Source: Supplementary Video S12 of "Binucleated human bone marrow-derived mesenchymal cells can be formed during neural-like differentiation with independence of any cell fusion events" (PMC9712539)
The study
The authors culture mesenchymal stromal cells from the bone marrow of healthy human donors (hBM-MSCs, passage 3-4), put them in a neural induction medium (retinoic acid, dibutyryl cAMP, BDNF, GDNF, IGF-1), and follow cell shape and nuclei by live imaging.

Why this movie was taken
It is one of several that follow the nucleus inside individual living cells after induction. Cells were transfected with histone H2B-GFP, which labels chromatin (green); only some cells carry it. Grey is the transmitted-light (phase-contrast) image, overlaid with the green in one panel. A white arrow marks a cell of interest in the opening frame. The two bright vertical lines are probably the grid of the culture dish (a gridded dish was used). Widefield microscope, one image every 30 min, within the first 71 h after induction medium was added; the exact time span is not given, and frames may be repeated or held. No clock or scale bar is visible in the frames checked.

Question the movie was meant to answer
What are the shape and position of the nucleus within the marked cell over time, and how do they relate to any movement of the cell?

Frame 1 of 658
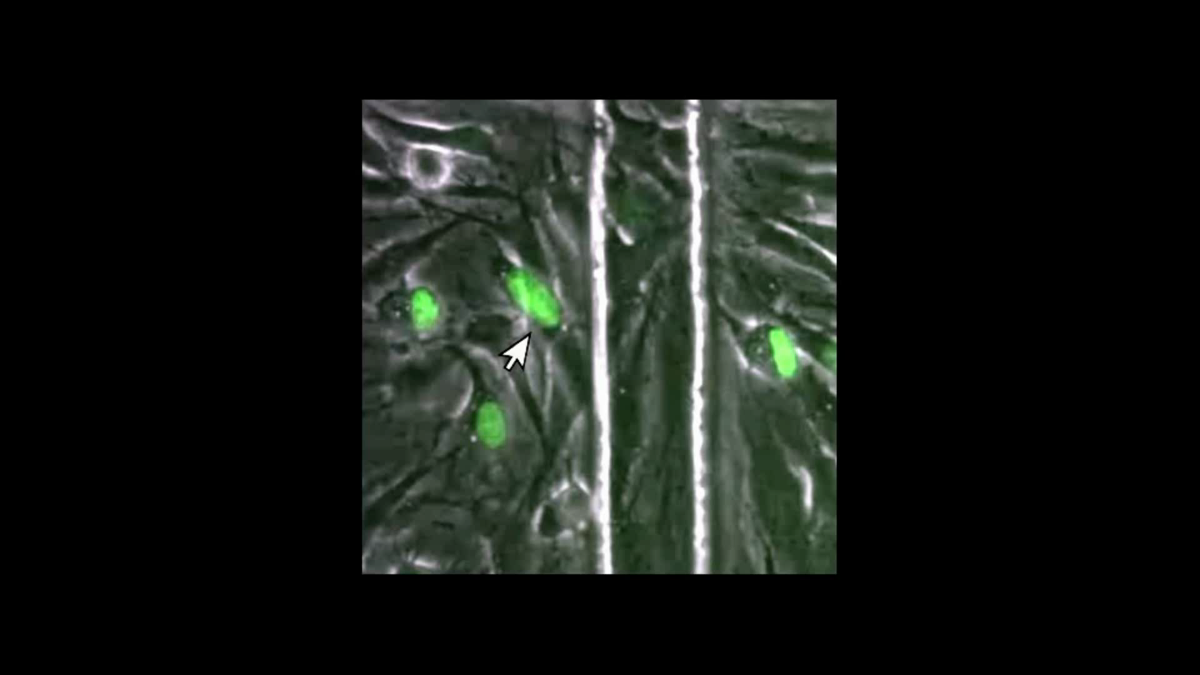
These are human bone-marrow stromal cells in a crowded adherent layer, where long, flat fibroblast-like bodies and thin processes overlap. H2B-GFP is built into nucleosomes, so it marks the chromatin, and through it the nucleus, in the few cells that carry the construct.

In adherent cells generally, actin cables pressing from above and at the sides flatten and stretch the nucleus. LINC complexes couple the nuclear envelope to actin and to microtubule motors, which can move or rotate it, while lamins and chromatin resist deformation. The induction cocktail, including cAMP and retinoic acid signals, may alter contractility and adhesion. The movie asks whether the nucleus then changes shape or place inside its cell, and whether that goes with cell migration.

At the start, the marked cell is in interphase: its chromatin fills a smooth, elongated oval with mild internal texture and no condensed chromosomes. The nucleus lies roughly in line with a thin bright process at one end, suggesting that it follows the cell's long axis, although overlapping neighbours hide the cell's outline. Other labelled nuclei range from plump ovals to a narrow rod, and two sit beside granular cytoplasm, so they are probably off-centre. One unlabelled cell looks rounded, with a bright phase halo, and is presumably weakly attached. A single frame cannot show movement.

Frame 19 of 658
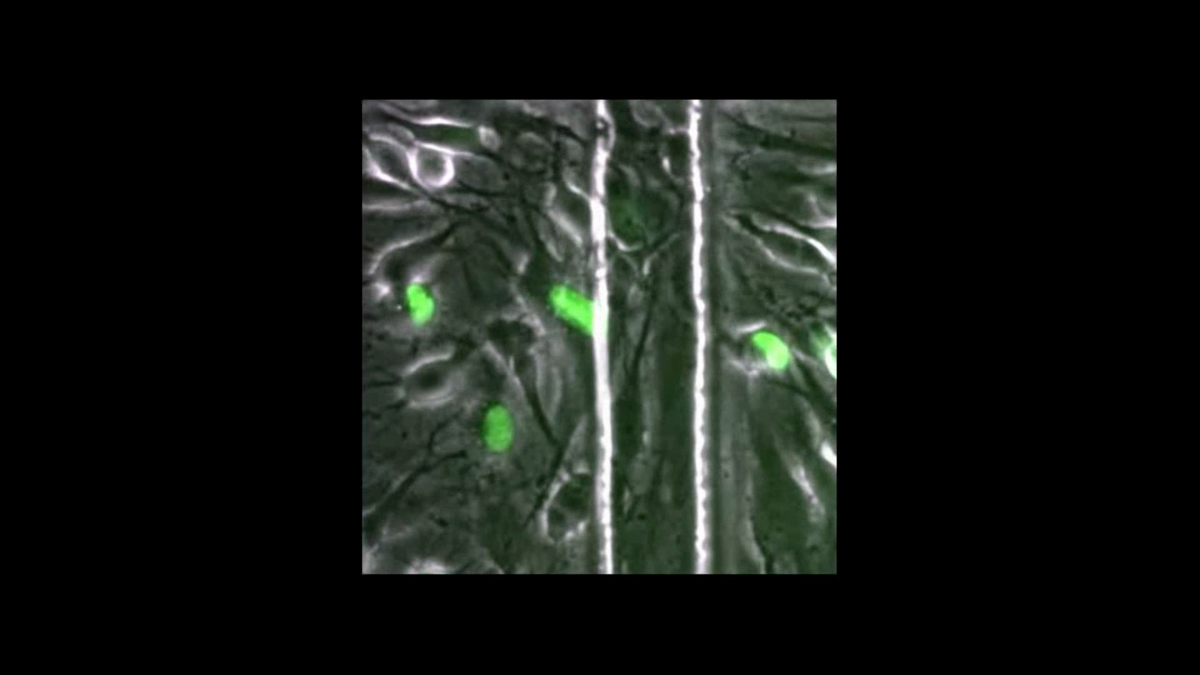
The marked cell's nucleus is being carried across the layer, leading end first and slightly oblique to its own long axis: its chromatin shifts by about 60% of a nuclear length while neighbouring nuclei barely shift, and its leading end reaches the grid line, which now hides that tip. It stays a smooth, elongated interphase oval and turns slightly, so it travels without obvious squeezing. Actomyosin contraction behind it or LINC-linked microtubule motors could drive this. The cell may be crawling as well, because its borders are too faint to separate the two. The bright process I aligned with the nucleus stays behind, so it is either a trailing tail or a neighbour's edge.

Two other nuclei deform with little travel. One becomes notched, and the former rod bends and reorients, probably under uneven cytoskeletal load. The lower oval hardly changes, so nuclear remodelling is not uniform. Each image is held for about eight displayed frames and this interval contains only two new ones, so at one image per 30 min it covers about an hour.

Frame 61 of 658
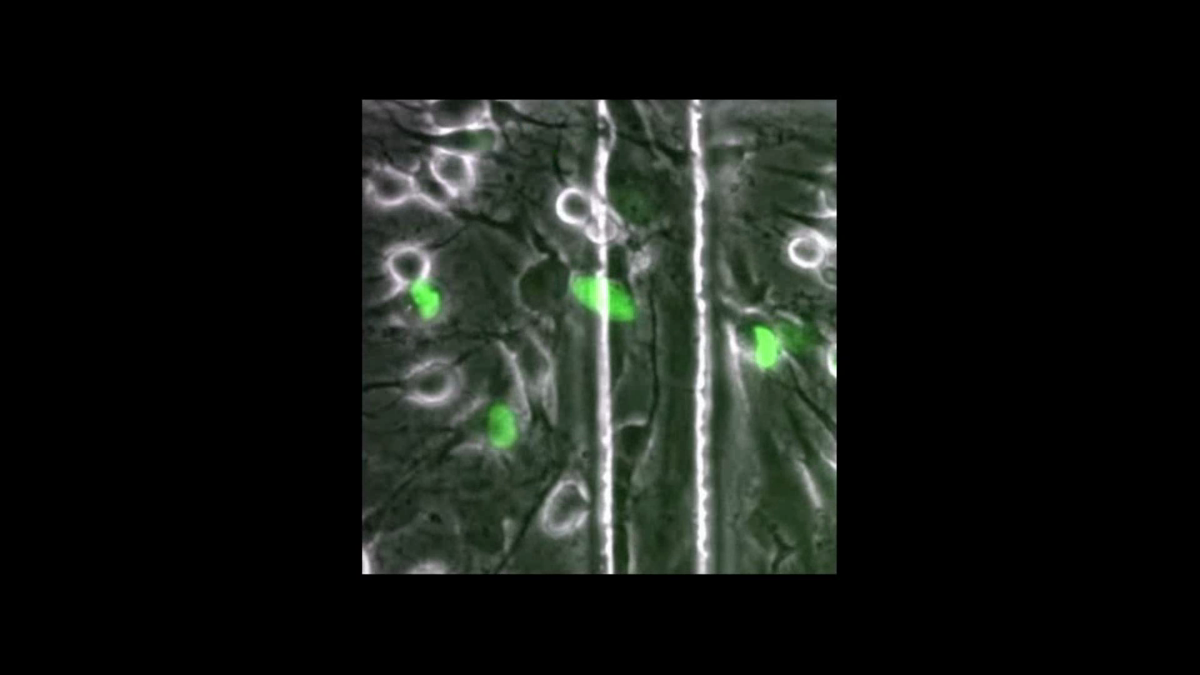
The marked cell's nucleus continues toward and across the grid line, but more slowly, advancing about a third of its length, and is almost stationary by the end. Its leading tip emerges beyond the line, narrower than the blunt rear, and its axis tilts further from the line. The chromatin stays interphase-like, so the envelope is probably under uneven pull without severe constriction.

Behind it, a dark, unlabelled-looking body gathers into a compact form with a thin process and ends up touching the nucleus's rear. It could be a neighbour or the marked cell's own cytoplasm; without a clear border, crawling and nuclear displacement within the cell remain unseparated.

Several cells around it retract into rounded, haloed bodies, consistent with stronger contractility or weakened adhesion, both plausible responses to induction. Beside one such body, the notched nucleus becomes more irregular and lies at its edge, probably off-centre. The nucleus across the grid turns upright and indents, while the lower oval barely changes.

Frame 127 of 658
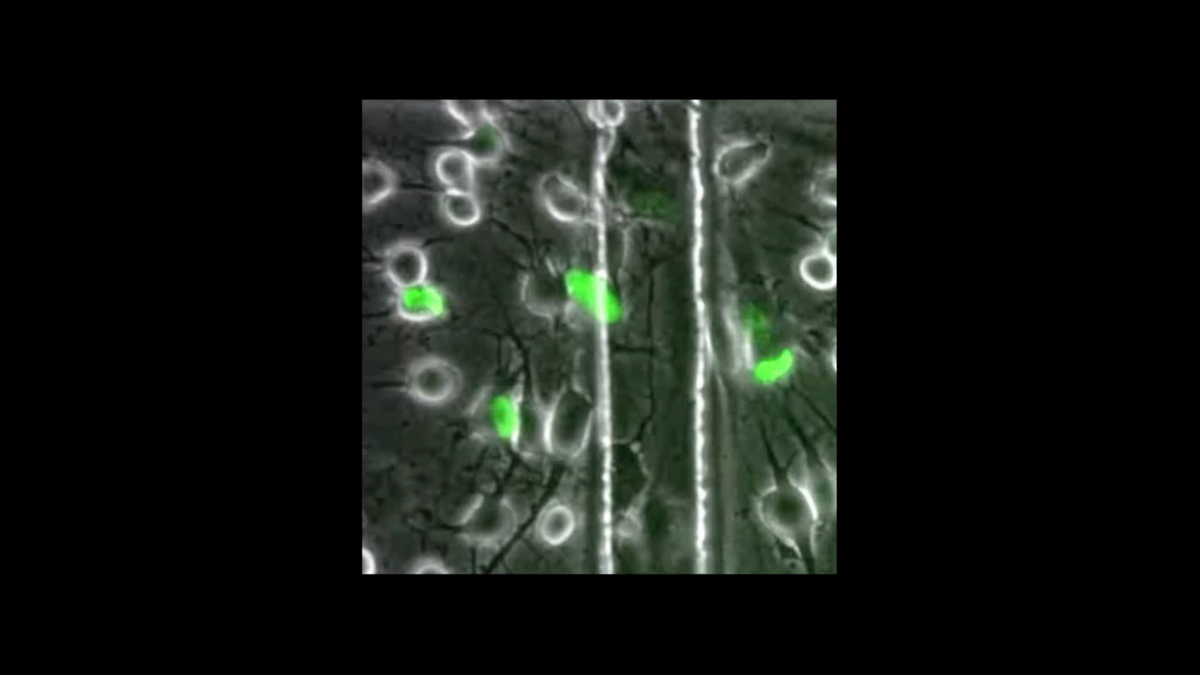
The marked cell's nucleus has stopped advancing and begins to back up: it holds nearly still at first, then from about midway slips back by roughly 15% of its length and turns more upright, still a smooth interphase oval. The dark body behind it develops a ragged, then bright rim, and the nucleus ends against that body's edge. If this is the marked cell's own contracting cytoplasm, the nucleus is off-centre. Dynein or actomyosin pulling it back could explain the reversal, but a touching neighbour remains possible.

Neighbouring cells keep retracting. The notched nucleus's cell draws into a haloed body as its nucleus curls and swings crosswise, so rounding and nuclear deformation coincide. Across the grid, the indented nucleus bends into a bean shape and shifts while a dimmer nucleus passes it, and the lower oval now narrows beside a bright cell edge. Near the lower margin, another cell pulls into a compact body with dark processes, a neuron-like outline that retraction alone could produce.

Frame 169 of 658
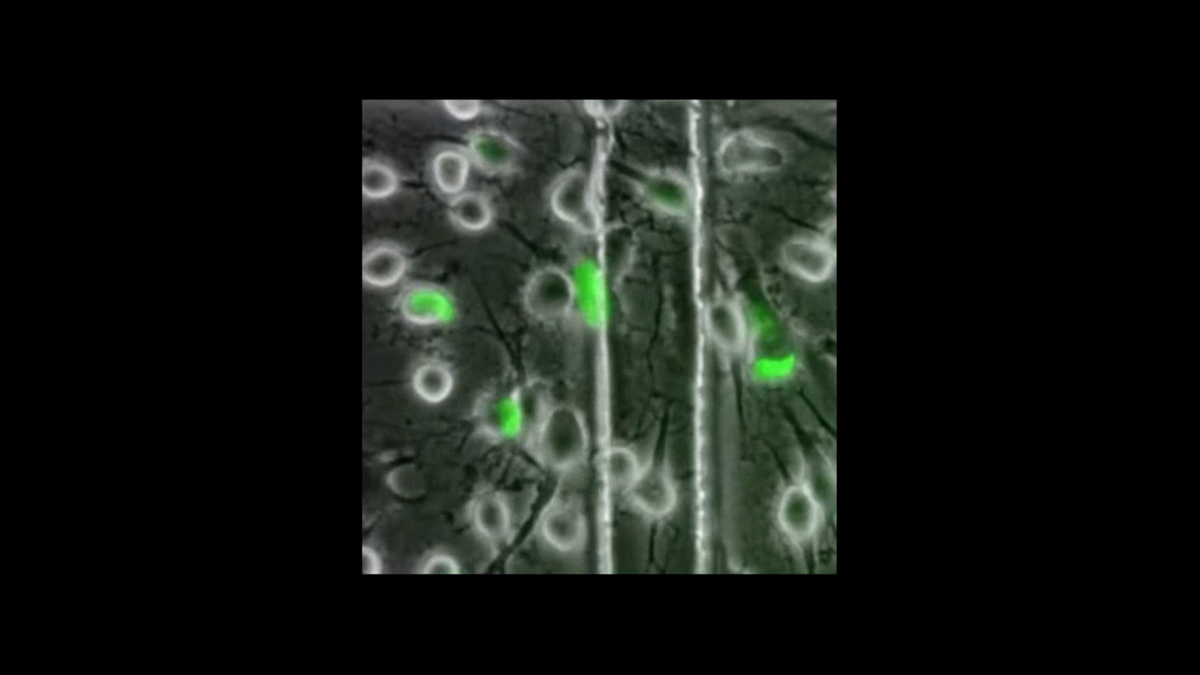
The marked cell's nucleus is now turning rather than travelling: it rotates by roughly 35° to lie almost upright along the grid line, in small steps through the whole interval, while its centre hardly shifts. Unequal microtubule-motor or actomyosin forces, or turning of the whole cell, could produce this. Its chromatin remains a smooth interphase oval.

The dark body beside it rounds up inside a nearly complete bright halo, with the nucleus outside. The rim appearing between them favours a touching neighbour, although a nucleus bulging from its own contracted cell is still possible.

The notched nucleus is clearer: its cell becomes a separate haloed oval, and the chromatin curves along one edge, so it is off-centre. Across the grid, the bean-shaped nucleus flattens crosswise at the end of a dark body. Between the grid lines, two flat cells contract; one keeps a tapered process where a thin strand already lay, supporting process formation by retraction rather than outgrowth.

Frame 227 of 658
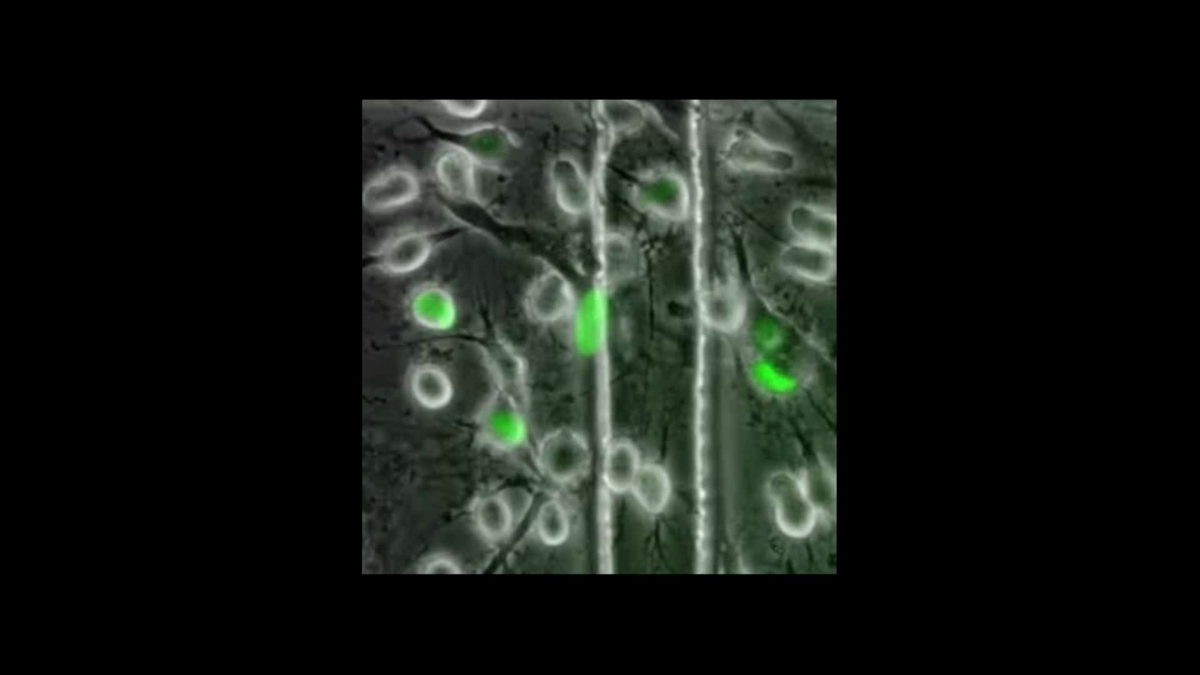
The marked cell's nucleus is travelling again, now along the grid line rather than across it. It drifts slowly at first and faster late, covering roughly 40% of its length, and its tilt swings past upright to the other side. Its chromatin stays a smooth interphase oval, so the pulling forces move and turn it without visibly constricting it. The dark body beside it ruffles, then rounds up again and stays almost in place as the nucleus slides past, which further favours a separate neighbour.

A haloed, round neighbour with thin processes abruptly loses its halo and stretches into a dark spindle, probably within one imaging interval, and the spindle's tip then reaches the nucleus's rear. The spindle is therefore a separate cell, and it shows that rounding can reverse quickly here.

Other nuclei change shape instead. The curled one comes to nearly fill its haloed cell, still brightest along one edge, and the lower oval shortens, both consistent with lost stretching as cells contract. Across the grid, the flattened nucleus bends into a crescent beneath the dimmer one, which rounds up, perhaps by mutual pressure.

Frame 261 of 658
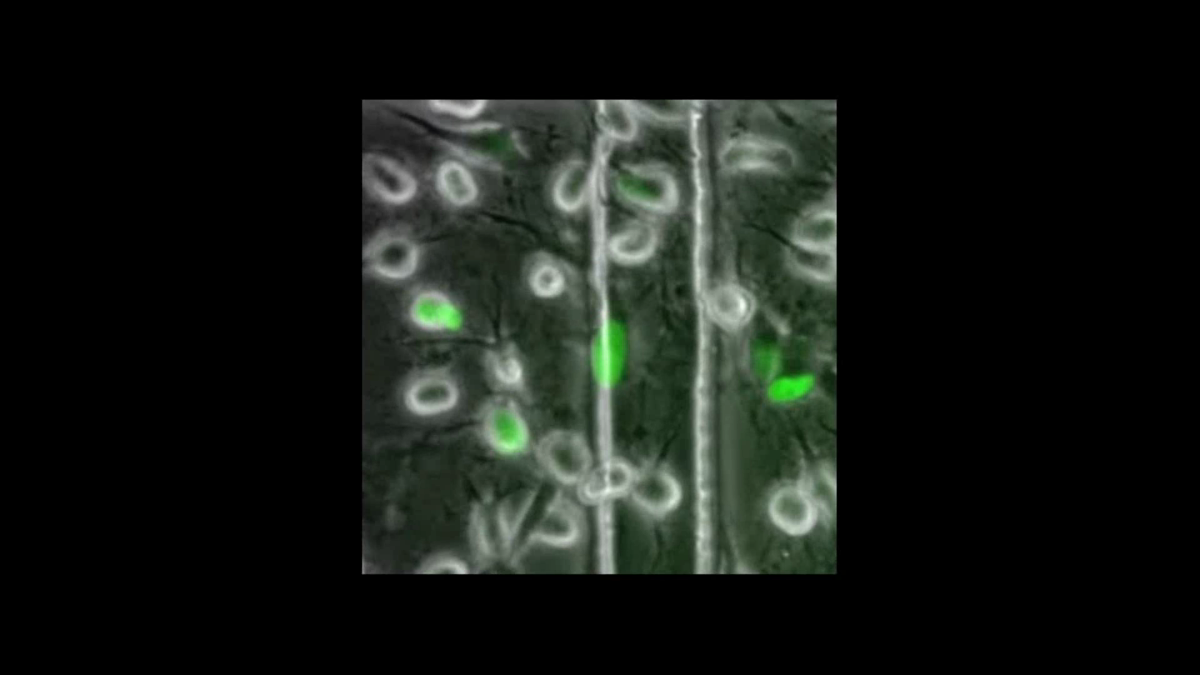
The marked cell's nucleus keeps travelling along the grid line and now slips across it, covering about half its length, mostly in the middle two of the four imaging steps, while staying a smooth, nearly upright interphase oval. The dark body beside it shrinks to a small bright ring and is left behind, so it is almost certainly a separate neighbour. The spindle at the nucleus's rear thins and fades as the nucleus leaves. Because it came from a neighbour that had been round, it is probably that cell spreading flatter, not the marked cell's tail. No halo surrounds the marked nucleus, so its cell is probably still flat, and crawling remains unseparated from internal displacement.

Clearer internal motion occurs between the grid lines: a dim nucleus draws out a tapered end that sweeps round inside its haloed cell, which hardly travels, as expected if cytoskeletal forces pull on the envelope. The compact nucleus becomes two-lobed, one lobe pressing past its cell's bright rim, without visible condensed chromosomes. Across the grid, the crescent straightens as it separates from its dimmer neighbour, so its bend was reversible.

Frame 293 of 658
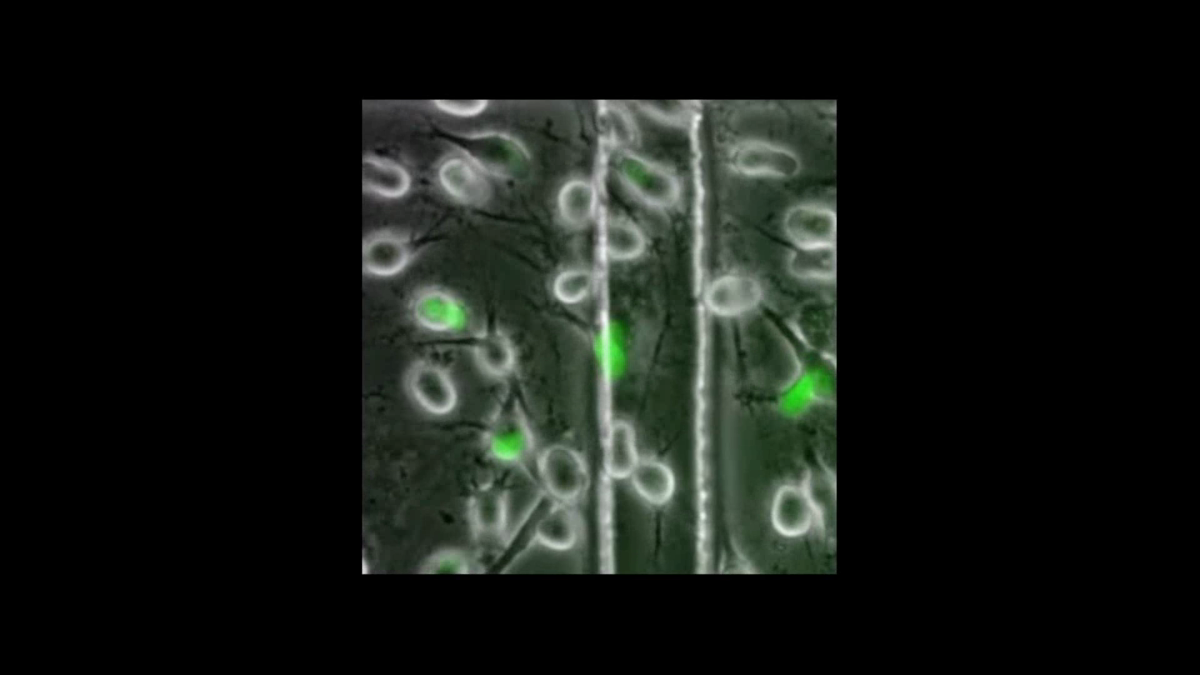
The marked cell's nucleus stops travelling and deforms: its centre hardly moves while it rocks one way and then back, shortens by roughly 15%, and loses its smooth outline as one flank becomes notched. The chromatin shows no condensed chromosomes, so the envelope is probably relaxing from stretch or being dented by uneven cytoskeletal load. A neighbour's dark process ends near this nucleus midway through, but contact is unproven. The small ringed body left behind reopens into a larger cell, confirming it as separate.

The clearest polarisation is in the cell holding the lower oval. Its body draws into a pear shape with dark processes at the tapered end, and its nucleus moves to the opposite end, becoming a flat-topped cap. Cytoskeleton and cytoplasm gathering at the process base could push it there. Elsewhere, the two-lobed nucleus stays joined. Across the grid, the dim nucleus slips past the bright one, which tilts more upright, so their contact is not fixed.

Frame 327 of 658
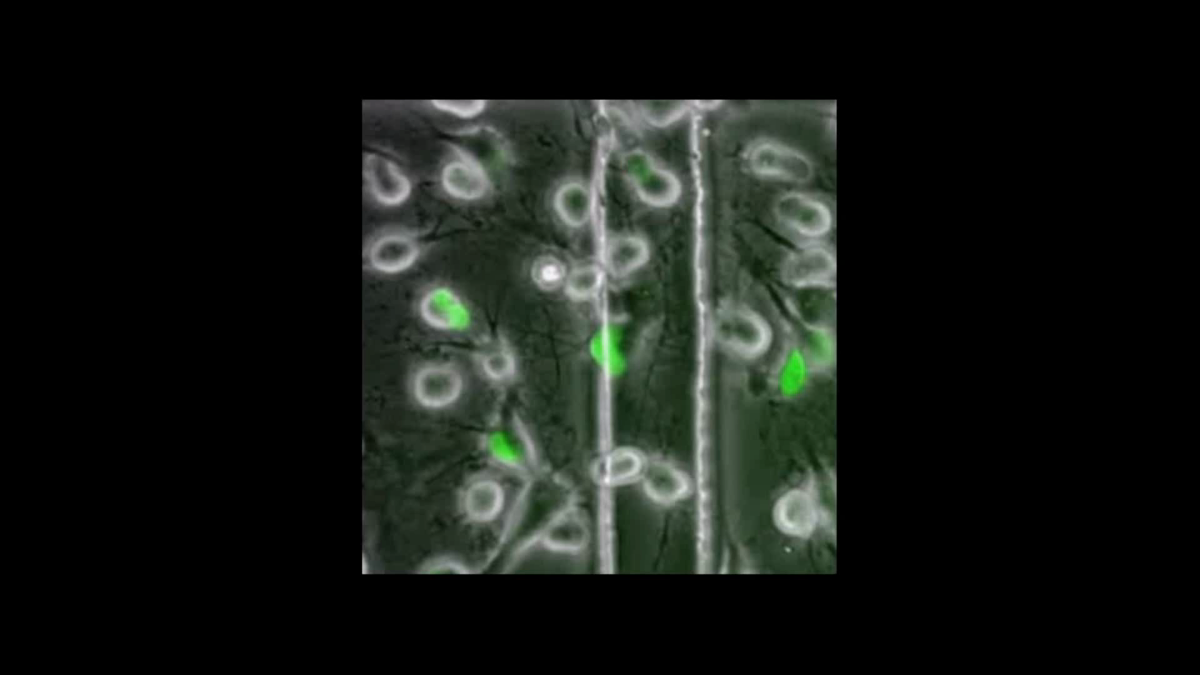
The marked cell's nucleus stays in place and folds: the shallow notch on its flank deepens until the chromatin is kidney-shaped, with little net travel. Because the dent persists and grows, local pressure or pull on the envelope now looks likelier than simple relaxation. The hollow faces a faint granular area, possibly the cell's own cytoplasm; in other cells the centrosome and its microtubules can sit in such a dent, but nothing here labels them.

Across the grid, the bright nucleus turns upright, tapers to a teardrop and separates from its dimmer neighbour late in the interval. The haloed cell nearby moves downward while the dark process that seemed joined to it stays put, so that process probably belongs to another cell. The cap-shaped nucleus tilts into a bean but remains against its cell's edge. Beneath it, a haloed neighbour loses its rim and apparently flattens, suggesting that rounding is reversible here.

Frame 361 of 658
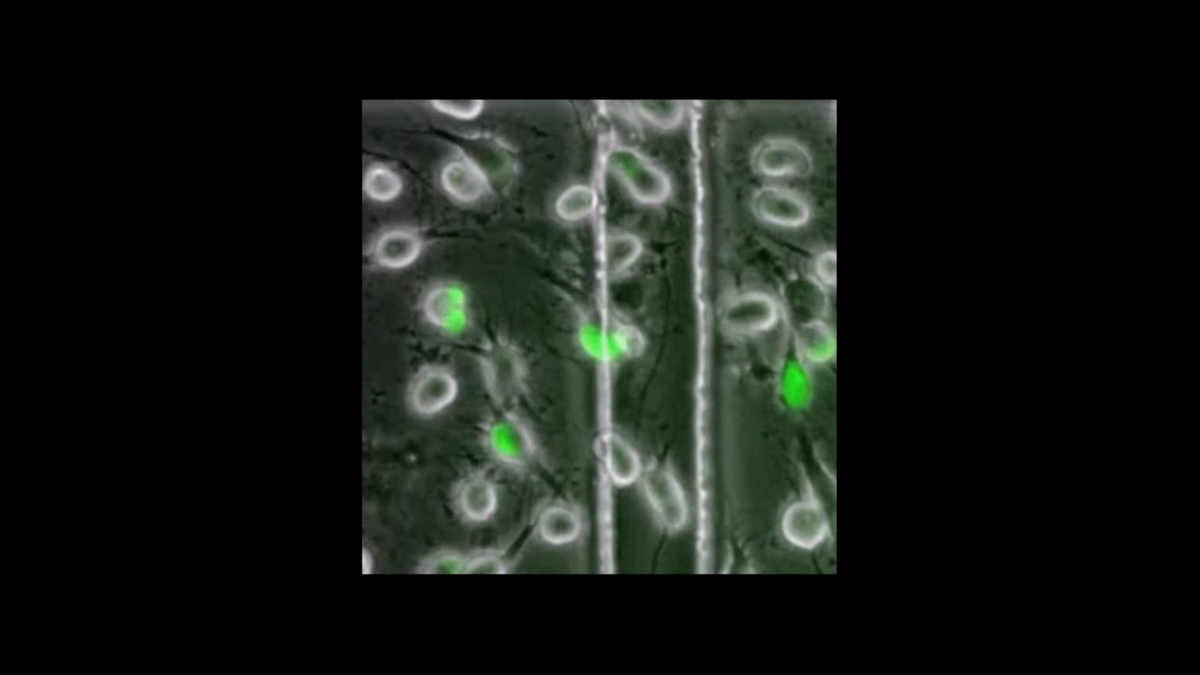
The marked cell's nucleus pivots rather than travels. It swings through roughly 65° until it lies across the grid line, then tips slightly back, its length unchanged and its centre shifting only slightly. The hollow turns with it, from facing sideways to facing mostly upward, so the dent belongs to the nucleus, perhaps held by lamins or an attached organelle, and is not just stamped by a fixed obstacle. Unequal motor or actomyosin forces could turn it, but whole-cell turning remains possible. A small haloed neighbour apparently moves down the grid late and touches the nucleus's end; the dent came first, so this contact did not cause it.

Across the grid, the dim nucleus gives clearer evidence of position: its cell rounds up and the chromatin settles as a cap at one side. The bright teardrop meets that cell, then moves away, its taper aligned with a dark process. The two-lobed nucleus swings late to line its cell's edge. Nearby, a small haloed cell spreads into a ragged, flatter body, another sign that rounding reverses.

